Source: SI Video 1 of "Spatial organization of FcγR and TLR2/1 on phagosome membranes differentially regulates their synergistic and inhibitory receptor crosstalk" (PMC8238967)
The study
The authors present ligands for two innate immune receptors, IgG for FcγR and the lipopeptide Pam3CSK4 for TLR2/1, on synthetic silica particles offered to RAW264.7 mouse macrophages. The ligands are either mixed over the particle or placed on opposite halves (Janus particles), and cell responses are compared.

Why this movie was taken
It is a live-cell example of the NF-κB assay. A RAW264.7 macrophage expressing EGFP-RelA (p65, one of the five NF-κB components) is filmed with 3 µm Janus IgG/Pam3CSK4 particles. Pseudo-colours, as given for the matching figure: RelA green, nucleus (Hoechst) blue, IgG side of the particle red, Pam3CSK4 side cyan. Single panel, fluorescence. Scale bar 10 µm. The printed clock, read as h:min:s, runs from 00:00:00 to 02:01:00; the frame interval is not stated, but the clock and number of distinct frames suggest about 20 s. About half of the frames in the file are duplicates.

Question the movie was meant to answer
After the cell is exposed to the particle, does the distribution of RelA between cytoplasm and nucleus change, and if so when and how?

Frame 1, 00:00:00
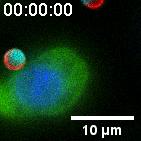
The macrophage is at rest with respect to NF-κB: EGFP-RelA fills the cytoplasm around the Hoechst-stained nucleus and is weaker over the nucleus itself. Some of the RelA signal over the nucleus may come from cytoplasm above and below it. In unstimulated cells generally, IκB proteins bind RelA dimers, mask their nuclear localisation signals and favour export, so the pool stays mostly cytoplasmic while still shuttling.

The particle offers two inputs. Pam3CSK4 engages TLR2/1, which is known to signal through MyD88 and IKK to destroy IκB, freeing RelA to enter the nucleus and switch on inflammatory genes. IgG clusters Fcγ receptors, whose Syk signalling drives actin-based engulfment and can feed into NF-κB. Because the ligands sit on opposite halves, the two receptor types should be engaged at separate patches of membrane, and RelA's location reports the downstream outcome.

One Janus particle already lies at the cell margin, close to the nucleus, with part of its IgG side toward the cell body and its Pam3CSK4 side turned partly outward. Whether it is bound, or merely adjacent, cannot be told from one plane, and no engulfment is evident. A second particle lies clear of the cell. The brighter RelA region beyond the nucleus, cut off by the field edge, may be thicker cytoplasm or a neighbour.

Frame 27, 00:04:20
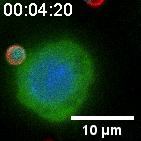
The macrophage pulls itself into a compact, rounded shape while RelA stays mostly cytoplasmic. Cytoplasm that ran past the field edge is drawn in toward the cell body, mostly within the first two to three minutes, and the nucleus shifts about 2 µm away from that side. By 4:20 RelA forms a nearly complete ring around the nucleus. Actomyosin contraction and loosened adhesion probably drive this, but ordinary macrophage motility would look the same, so it cannot be credited to the particle.

The bright region left open earlier now looks mainly like this cell's own cytoplasm, though a separate RelA-positive patch seen briefly at 2:00 could be a neighbour or a lobe of this cell.

The particle keeps its place at the margin as the cell reshapes, which is consistent with attachment but does not prove it, and no cup surrounds it. Its weaker Pam3CSK4 face probably reflects rotation or focus. In other cells, IκB loss and RelA entry usually take ten minutes or more, so a cytoplasmic pool does not yet argue against signalling.

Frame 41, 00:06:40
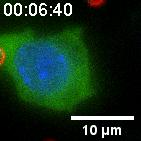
The macrophage reverses its rounding and spreads again, while RelA stays mostly cytoplasmic. A small bulge appears beside the particle by 5:20. By 6:00 RelA-filled lobes extend both next to the particle and from a separate part of the margin, and by 6:40 the particle-side lobe runs past the field edge. Actin polymerisation probably drives these lobes; since one lies away from the particle, they need not be a phagocytic response.

The nucleus shifts about 2.5 µm toward the particle side, and its heterochromatin chromocentres sharpen, perhaps because the spreading cell flattens it or brings it into focus.

Between 5:20 and 6:00 the particle turns, bringing its IgG side to face the cell, then moves outward with the advancing cytoplasm. The distant particle barely moves, so this is not stage drift. Fcγ receptor binding could have rotated and held it, but pushing or rolling would look similar. No closed cup is visible, and the particle is now partly out of view.

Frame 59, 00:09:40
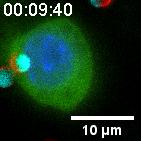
The macrophage now holds a particle just inside its margin, pressed against the nucleus, which is the best hint of uptake so far. The cell first shifts further toward the field edge, then from about 8:00 moves back and rounds up, its corners smoothing. A particle comes in with it, Pam3CSK4 face toward the nucleus and IgG face outward. RelA-filled cytoplasm flanks it and thins over its outer, IgG side, so it may be in a deep cup or phagosome, though one plane cannot exclude a particle lying over or under the cell. Actin and myosin probably pull it inward.

A second particle appears beside it by 9:20. The earlier one left view, so which is which is uncertain; if the inner one is the original, it has turned over. The distant particle's Pam3CSK4 face also appears, so focus may contribute to that brightening.

RelA remains mostly cytoplasmic. It stays at roughly 0.85 of the cytoplasmic level over the nucleus, the same as at 6:40, so rounding has not blurred the contrast and no entry has begun.

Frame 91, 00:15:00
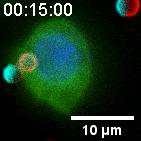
The macrophage carries the inner particle with it, which strengthens the case for attachment. The cell pushes toward the field edge until about 11:20, then draws back, and the particle keeps its place against the nucleus throughout. The distant particle instead slides steadily about 4 µm away, so it is probably unbound.

The inner particle's outward IgG side fades until only the Pam3CSK4 face is left at 11:20. IgG then returns from about 12:20, encircles that face by 14:00, and by 15:00 mostly an IgG ring remains. This order fits a particle with its two halves partly stacked in depth while the focal plane moves from one to the other. The chromocentres blur too, so rotation or ligand loss need not be invoked. The second particle follows alongside, still outside the RelA-filled cytoplasm. The inner one still has little cytoplasm on its outer side, so full engulfment is unproven.

RelA remains mostly cytoplasmic. The nucleus looks slightly hazier with RelA than at 11:20, but the focus change could explain that, so I would not yet call it entry.

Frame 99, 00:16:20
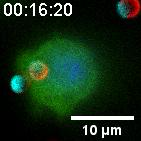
The macrophage pulls its body toward the side away from the field edge, and RelA-filled cytoplasm now lies on the inner particle's outer flank too, which strengthens the case for engulfment. The far margin retracts about 2.5 µm, mostly after 15:40, and a lobe spreads past the particle by 16:00. The nucleus and both cell-side particles shift together by about 2–3 µm, whereas the distant particle barely moves, so this is the cell dragging its cargo. A closed phagosome is still unproven, as the lobe could pass over or under the particle.

The inner particle's IgG ring becomes lopsided, with IgG brightest toward the nucleus and Pam3CSK4 outward. Focus alone explains this less well than the earlier ring, so the particle has probably turned or tilted, perhaps by cortical forces.

RelA now contrasts only weakly with the nucleus. Timing would suit entry after IκB loss, but Hoechst dims and blurs simultaneously, so overlapping cytoplasm could produce the same reading.

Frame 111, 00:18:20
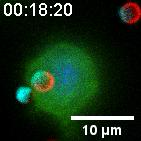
The macrophage rounds up again and draws its particle deeper into the cell body. The cytoplasmic lobe beside the inner particle shortens gradually, leaving only a thin RelA-filled rim there, while a faint extension lengthens from another part of the margin. The particle shifts almost 2 µm, while the brightest Hoechst signal moves about 1 µm toward it, leaving the two closer together. Cortical actomyosin tension probably rounds the cell and pulls its cargo along. The distant particle also moves nearly 1 µm in a similar direction, mostly late, so drift or flow may contribute.

The inner particle holds its orientation, with IgG toward the nucleus and Pam3CSK4 outward. Its IgG crescent sharpens and its profile widens, probably because focus passes nearer its equator. The second particle follows but remains at the edge. Closed uptake is still unproven.

RelA still contrasts weakly with the nucleus but does not exceed the cytoplasm. Hoechst stays blurred, so partial entry and overlapping cytoplasm remain indistinguishable.

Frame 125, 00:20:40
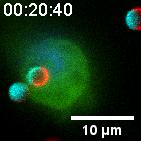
The macrophage abruptly repositions its nucleus, and RelA still shows no sign of concentrating there. Until about 20:00 the nucleus sits near the cell centre while the trailing cytoplasm gathers into a blunt corner. That corner then rounds off, and within 40 s the brightest Hoechst signal moves 3–4 µm toward the opposite margin. The distant particle barely moves in those 40 s, so this is not stage drift. Cortical contraction pushing cytoplasm and nucleus past each other is plausible, but a tilting cell or a different slice through a blurred nucleus could exaggerate the shift.

RelA is now brightest in the cytoplasm away from the nucleus and dim where Hoechst extends to the margin. This favours overlapping cytoplasm over substantial entry as the cause of the earlier weak contrast, although the nucleus remains out of focus.

The inner particle shifts only about 1 µm and keeps its IgG side inward, consistent with continued attachment. The second particle still lies outside the RelA-filled cytoplasm; its dimming and recovery probably reflect focus. Closed uptake remains unproven.

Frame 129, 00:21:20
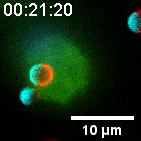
The macrophage draws its second particle closer and continues to separate its nucleus from the RelA-rich cytoplasm. That particle moves about 1.6 µm toward the cell at a steady pace through these 40 s, while the inner one shifts no more than about 0.6 µm. The distant particle also moves about 0.6 µm, mainly later and partly in another direction, so common drift explains little of the approach.

The second particle's Pam3CSK4 face narrows to an outward-facing cap, and faint IgG signal appears on its cell-facing side. It has probably turned, so both particles now present IgG inward. Fcγ receptor binding followed by actin-driven pulling would fit, but a focus change could also reveal the IgG half. The second particle remains outside the RelA-filled cytoplasm, and closed uptake of the inner one is still unproven.

The blurred Hoechst signal shifts another 1.5–2 µm away from the bulk of the RelA as the opposite margin retracts about 1 µm. RelA overlaps part of the Hoechst signal but is not concentrated there, so nuclear entry remains unsupported.

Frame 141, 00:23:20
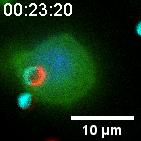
The macrophage brings its nucleus back toward the cell centre, and RelA still shows no enrichment there. The brightest Hoechst signal travels about 3–4 µm inward from the margin, mostly by 22:00, then sharpens through 23:20. RelA-rich cytoplasm again surrounds much of it and is weaker over its centre, which argues against strong entry, although a modest nuclear rise could be hidden by overlapping cytoplasm. This quick reversal suggests that the earlier separation was transient, probably cell tilt or cortical contraction, rather than lasting nuclear relocation.

RelA-positive cytoplasm also appears at the field edge by about 22:20 and reaches the inner particle's outer flank by 23:00. It may be this cell extending a lobe, though a neighbour or out-of-focus cytoplasm cannot be excluded.

Both cell-side particles move about 1 µm outward and keep IgG inward, consistent with continued attachment. The inner one's Pam3CSK4 side dims, probably through focus or tilt. Cytoplasm now flanks more of it, but closed uptake remains unproven.

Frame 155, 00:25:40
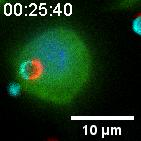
The macrophage withdraws the RelA-filled lobe beside its inner particle and rounds up again, without gathering RelA in the nucleus. The lobe is broad and bright at 23:40–24:00, tapers into the cell body by 24:40, and leaves only a thin rim by 25:20. This makes it more likely to be this cell's own protrusion, perhaps pulled back by cortical actomyosin.

The inner particle moves about 1.3 µm but holds IgG inward and Pam3CSK4 outward. RelA signal now overlaps both faces, and a faint rim persists outside as the lobe withdraws, which favours a deep cup or phagosome, although cytoplasm above or below could look the same. The second particle slides about 2.3 µm around the cell, more than the distant particle's shift, so drift alone does not explain it. It stays outside, and its IgG signal is lost, probably through focus or rotation.

RelA is weaker over the nucleus at 24:00–24:40, when the chromocentres are discernible. The contrast softens by 25:40 as Hoechst dims, so entry remains unproven.

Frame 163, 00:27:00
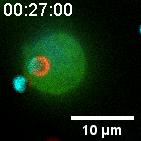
The macrophage contracts into a smaller, rounder profile and brings its inner particle deeper into the cell body. The margins opposite the particle pull in by about 0.8–1.5 µm while the particle moves about 1.3 µm inward, probably under cortical actomyosin tension. The distant particle moves about 1 µm in a partly similar direction, so displacement alone proves little, but the shrinking gap between the inner particle and the far margin is real repositioning within the profile. IgG still faces inward; the Pam3CSK4 face dims under overlapping RelA signal, consistent with a cup or phagosome, but also with tilt or focus.

The second particle follows, and by 26:20 a faint IgG rim reappears between its bright Pam3CSK4 face and the cell. This favours IgG-side contact and suggests that the earlier loss was partly a focus effect. It remains outside.

RelA becomes nearly even across the cell, but Hoechst fades in step, so the slice is probably leaving the nucleus and cannot show entry.

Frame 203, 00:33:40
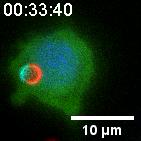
The macrophage spreads again and surrounds its inner particle with RelA-filled cytoplasm, the best support yet for engulfment. From its compact shape at 27:00 it grows corners from about 29:20 and widens by roughly 3 µm by 33:40, with a lobe beside the particle, probably through actin-driven protrusion. The particle drifts about 2 µm outward, yet cytoplasm now extends beyond its Pam3CSK4 side. Its two faces sharpen, so the slice probably passes near its equator, where flanking cytoplasm is stronger evidence of a phagosome. Closure above and below remains unseen. IgG keeps facing the nucleus, so the particle is not turning freely.

The second particle fades, reappears and moves outward with the margin, consistent with attachment outside the cell. It then fades out by 33:00 before reaching the field edge, so it has left the focal plane, perhaps after letting go.

As Hoechst returns from 29:20, RelA over the nucleus stays about level with the surrounding cytoplasm instead of falling back below it as at the start. Partial entry is more plausible than before, but chromatin remains blurred enough for overlapping cytoplasm to contribute.

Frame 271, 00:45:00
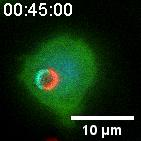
The macrophage has probably internalised its particle and now carries it deeper. After the lobe beside it withdraws by 35:20, the particle moves about 2.5 µm inward while the far margin and a particle at another field edge stay nearly fixed, so this is transport rather than drift. Its sharp outline suggests a slice near its equator, and RelA-filled cytoplasm lies all around it, broadening outside the Pam3CSK4 face. This strongly favours a phagosome, though membrane closure is not labelled. In other macrophages, dynein hauls large phagosomes persistently toward the nucleus (PMC5719076); cortical contraction may add to it here, as the cell narrows. The particle tilts by about 41:20 and partly turns back, keeping IgG broadly toward the nucleus.

A particle, probably the second one, reappears outside the cell, then vanishes by 43:20 without crossing the field edge, perhaps detached or out of focus.

RelA over the nucleus becomes about a tenth brighter than in nearby cytoplasm, consistent with partial entry. Hoechst dims as this happens, however, and the rounded cell gave a similar central excess at 27:00 when the slice had left the nucleus. Since the particle stays sharp, the nucleus may have shifted in depth, or Hoechst bleached, so this is not yet clear enrichment.

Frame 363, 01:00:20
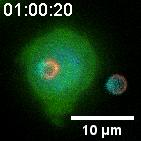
The macrophage keeps its particle deep inside and begins to gather RelA in its nucleus. Through about 55:00 RelA over the nucleus stays some 15–20% above the surrounding cytoplasm, little changed from 45:00. Between about 57:00 and 1:00:00 it pulls ahead, and by 1:00:20 it is about a third above the cytoplasm, which itself dims slightly. Hoechst is about as strong as at 45:00, so a better slice through the nucleus does not explain this, and overlapping cytoplasm could not make the nucleus brighter than its surroundings by so much. Net import is the better reading, although chromatin is still blurred. IKK signalling and IκB loss would explain it, but neither is labelled.

The particle moves about 1.6 µm, partly with the cell body, and keeps IgG toward the nucleus. Both faces dim from about 52:40 and the IgG crescent narrows, probably through tilt or focus rather than ligand loss.

The trailing lobe swings and shortens by 52:40, then lengthens again, so the cell remains motile. Another particle drops into the focal plane outside the cell at 46:20 and moves about 6 µm past the margin, mostly after 55:20, without visible capture.

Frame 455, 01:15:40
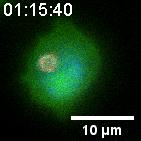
The macrophage keeps drawing RelA into its nuclear region, and NF-κB translocation is now clear. RelA there rises from about 1.4 times the surrounding cytoplasm to about 1.7 times, climbing fastest between about 1:04:00 and 1:08:00, while the cytoplasm dims a little. Overlapping cytoplasm could even out the contrast but not reverse it, so RelA is moving from one compartment to the other. IκB loss, exposing RelA's nuclear localisation signals, probably drives it. RelA is brightest between Hoechst-rich patches, so some perinuclear cytoplasm in a nuclear fold could contribute.

The particle stays inside beside the nucleus, shifting about 1 µm. Its IgG crescent closes into a ring, then a mottled disc, while Pam3CSK4 fades, probably through tilt or focus. Ongoing signalling from the phagosome is possible, but this cell alone cannot assign the response to either receptor.

The trailing lobe shortens as a point grows on the opposite margin. The outside particle wanders off, reappears, then leaves view uncaptured.

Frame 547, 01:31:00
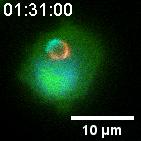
The macrophage goes on accumulating RelA in its nuclear region, so this is a slow build-up rather than a single jump. RelA there climbs from about 1.7 to about 1.9 times the surrounding cytoplasm while the cytoplasm stays nearly level. It does so while the nucleus changes from an elongated to a rounder profile, so a single unlucky slice is a poor explanation; Hoechst also brightens modestly, so a better-centred slice may add to the rise. Import probably still outpaces export and cytoplasmic retention. In other cells, newly made IκBα can later return RelA to the cytoplasm (PMC5106790), but no such reversal appears here. RelA remains brightest off-centre, where Hoechst is weaker, so a perinuclear pocket could still add signal.

The particle moves about 2 µm away from its earlier position by 1:23:20, then about 2 µm around the nucleus between 1:26:00 and 1:31:00, probably through motor transport and cortical forces acting on its phagosome. Its Pam3CSK4 face returns, supporting tilt or focus over ligand loss as the cause of the earlier fading. IgG again lies broadly toward the nucleus, with Pam3CSK4 outward.

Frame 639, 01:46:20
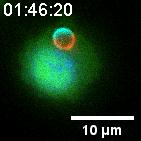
The macrophage brings nuclear RelA to about twice the level of the surrounding cytoplasm, and the rise then levels off from about 1:40:00. At 1:31:00 RelA was brightest in an off-centre patch; by 1:44:00 it spreads across most of the Hoechst profile, still uneven but clearly above the cytoplasm. Hoechst-rich patches become easier to see from about 1:38:40, so the slice probably cuts the nucleus better, and a perinuclear pocket now explains less of the signal. RelA is weaker over the densest patches, perhaps because compact chromatin leaves it less room. A plateau suggests import and export have come into balance, with no visible reversal, although in other cells IκBα resynthesis can do this within a similar period.

The particle moves about 1 µm farther from the nucleus by about 1:40:00; after 1:41:20 particle and nucleus shift together by about another 1 µm. Cortical forces or motor transport could move the particle. IgG still faces the nucleus, but RelA beyond the Pam3CSK4 face is now faint. Cytoplasm there is probably thin, so this view alone cannot confirm that the phagosome is closed.

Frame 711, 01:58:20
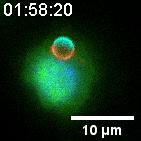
The macrophage keeps RelA in its nucleus to nearly the end of the recording, about an hour after RelA there first clearly exceeded the cytoplasm, with no return to the cytoplasm. RelA stays at about twice the surrounding level across most of the Hoechst profile. It remains weaker around one persistent Hoechst-bright patch, which supports partial exclusion from compact chromatin. The nuclear signal looks slightly duller by 1:58:20, a drop of only about 5%, but focus or bleaching could explain that, so I would not call it export. Continued IKK activity probably keeps import ahead of IκBα resynthesis, though neither is labelled.

The particle and nucleus move about 1.5 µm in the same direction, mostly after 1:54:20, keeping their spacing. The cell probably carries its cargo along, although stage drift cannot be excluded without the distant particle. The particle's faces blur and tilt around 1:52–1:56, then sharpen again with IgG toward the nucleus, so it rocks rather than turns over. Faint RelA beyond its Pam3CSK4 face is consistent with a phagosome, but closure remains unproven.

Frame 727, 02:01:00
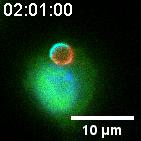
The macrophage ends the recording with RelA still concentrated in its nucleus, about an hour after it first clearly exceeded the cytoplasm. RelA stays at about twice the surrounding level across most of the Hoechst profile and weaker around the same bright chromatin patch. The slight dulling noted at 1:58:20 does not progress, which argues against export having begun.

The nucleus moves about 1.3 µm and the particle a little under 1 µm in nearly the same direction, so either the cell body carries its cargo or the stage drifts. The particle also turns, steadily from about 1:59:00: the Pam3CSK4 face narrows to a crescent swung by roughly 45–50°, and IgG spreads across more of the profile. The chromatin patch keeps its place in the nucleus, so the particle probably rotates within its pocket rather than with the whole cell. In other macrophages, active phagosome rotation depends on microtubules (PMC9512794).

Overall, RelA goes from mostly cytoplasmic, through an ambiguous even phase, to nuclear enrichment that emerges by about 1:00:00, builds for some 40 minutes and then holds. Without controls, this cell cannot show which receptor drove it.

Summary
The macrophage meets IgG and Pam3CSK4 on opposite halves of a particle, so Fcγ receptors and TLR2/1 could signal from separate membrane patches. In other cells, these signals lead through IKK to IκB loss, which frees RelA to enter the nucleus. Here RelA starts mostly cytoplasmic (0:00:00) while a particle lies at the cell margin. The cell repeatedly rounds and spreads, and by about 0:09:40 a particle, possibly the original, lies against the nucleus. It then moves with the cell and is surrounded by RelA-filled cytoplasm by 0:33:40–0:45:00, so it has probably been engulfed, although phagosome closure is not shown. RelA contrast with the nucleus softens from about 0:15:00, when blur and overlapping cytoplasm confuse the reading, and is about level by 0:33:40. From about 0:57:00 RelA over the nucleus pulls ahead, standing about a third above the cytoplasm at 1:00:20, 1.7 times it at 1:15:40 and about twice it by 1:40:00, then holds there to 2:01:00 while the cytoplasm is slightly dimmer than before. The particle ends beside the nucleus, nearer the margin.

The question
Yes: RelA shifts from mostly cytoplasmic to enriched in the nucleus. The movie answers this clearly for direction and course, and only partly for onset and mechanism. RelA over the nucleus is roughly 0.9 of the cytoplasmic level at 0:00:00, about equal at 0:33:40, clearly higher by 1:00:20, and about double from 1:40:00. The clear rise begins near 0:57:00–1:00:00, about 50 minutes after a particle is first seen inside the cell outline, builds over some 40 minutes and does not reverse. Smaller partial entry, between about 0:27:00 and 0:57:00, is possible but obscured by focus. The late enrichment is not a focus effect, because Hoechst is about as strong at 1:58:00 as at 0:10:00 while RelA contrast is reversed. IκB and receptor activity are unlabelled, and with one cell and no control particles, neither receptor, nor the particle itself, can be shown to be the cause.

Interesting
1. Clear RelA enrichment begins about 50 minutes after apparent uptake starts and then builds slowly. Soluble Pam3CSK4 in macrophages removes IκBα within 15 minutes, and it is remade by an hour (PMC3468568), so this cell seems late. Signalling may need to build up, perhaps from the phagosome. I am moderately sure of the delay and unsure of its cause. Imaging IκBα loss alongside RelA in many cells, with uptake blocked or allowed, would test this.

2. The inner particle keeps IgG broadly toward the nucleus from about 0:16:20, usually within about 60°, despite cell reshaping, yet it still rocks and turns by roughly 45–50° after 1:59:00. Ligand–receptor bonds may tether its orientation loosely. I am fairly sure of the persistence, less sure of tethering. Track particles in 3D with plain, IgG-only or reversed-entry controls, and disrupt actin or microtubules.

3. RelA stays nuclear for about an hour, levelling off instead of falling, and is weaker around a Hoechst-bright patch. Negative feedback may be weak or late, and compact chromatin may exclude RelA. I am fairly sure of the former observation and moderately of the latter. Longer filming with an IκBα reporter and confocal stacks would test both.

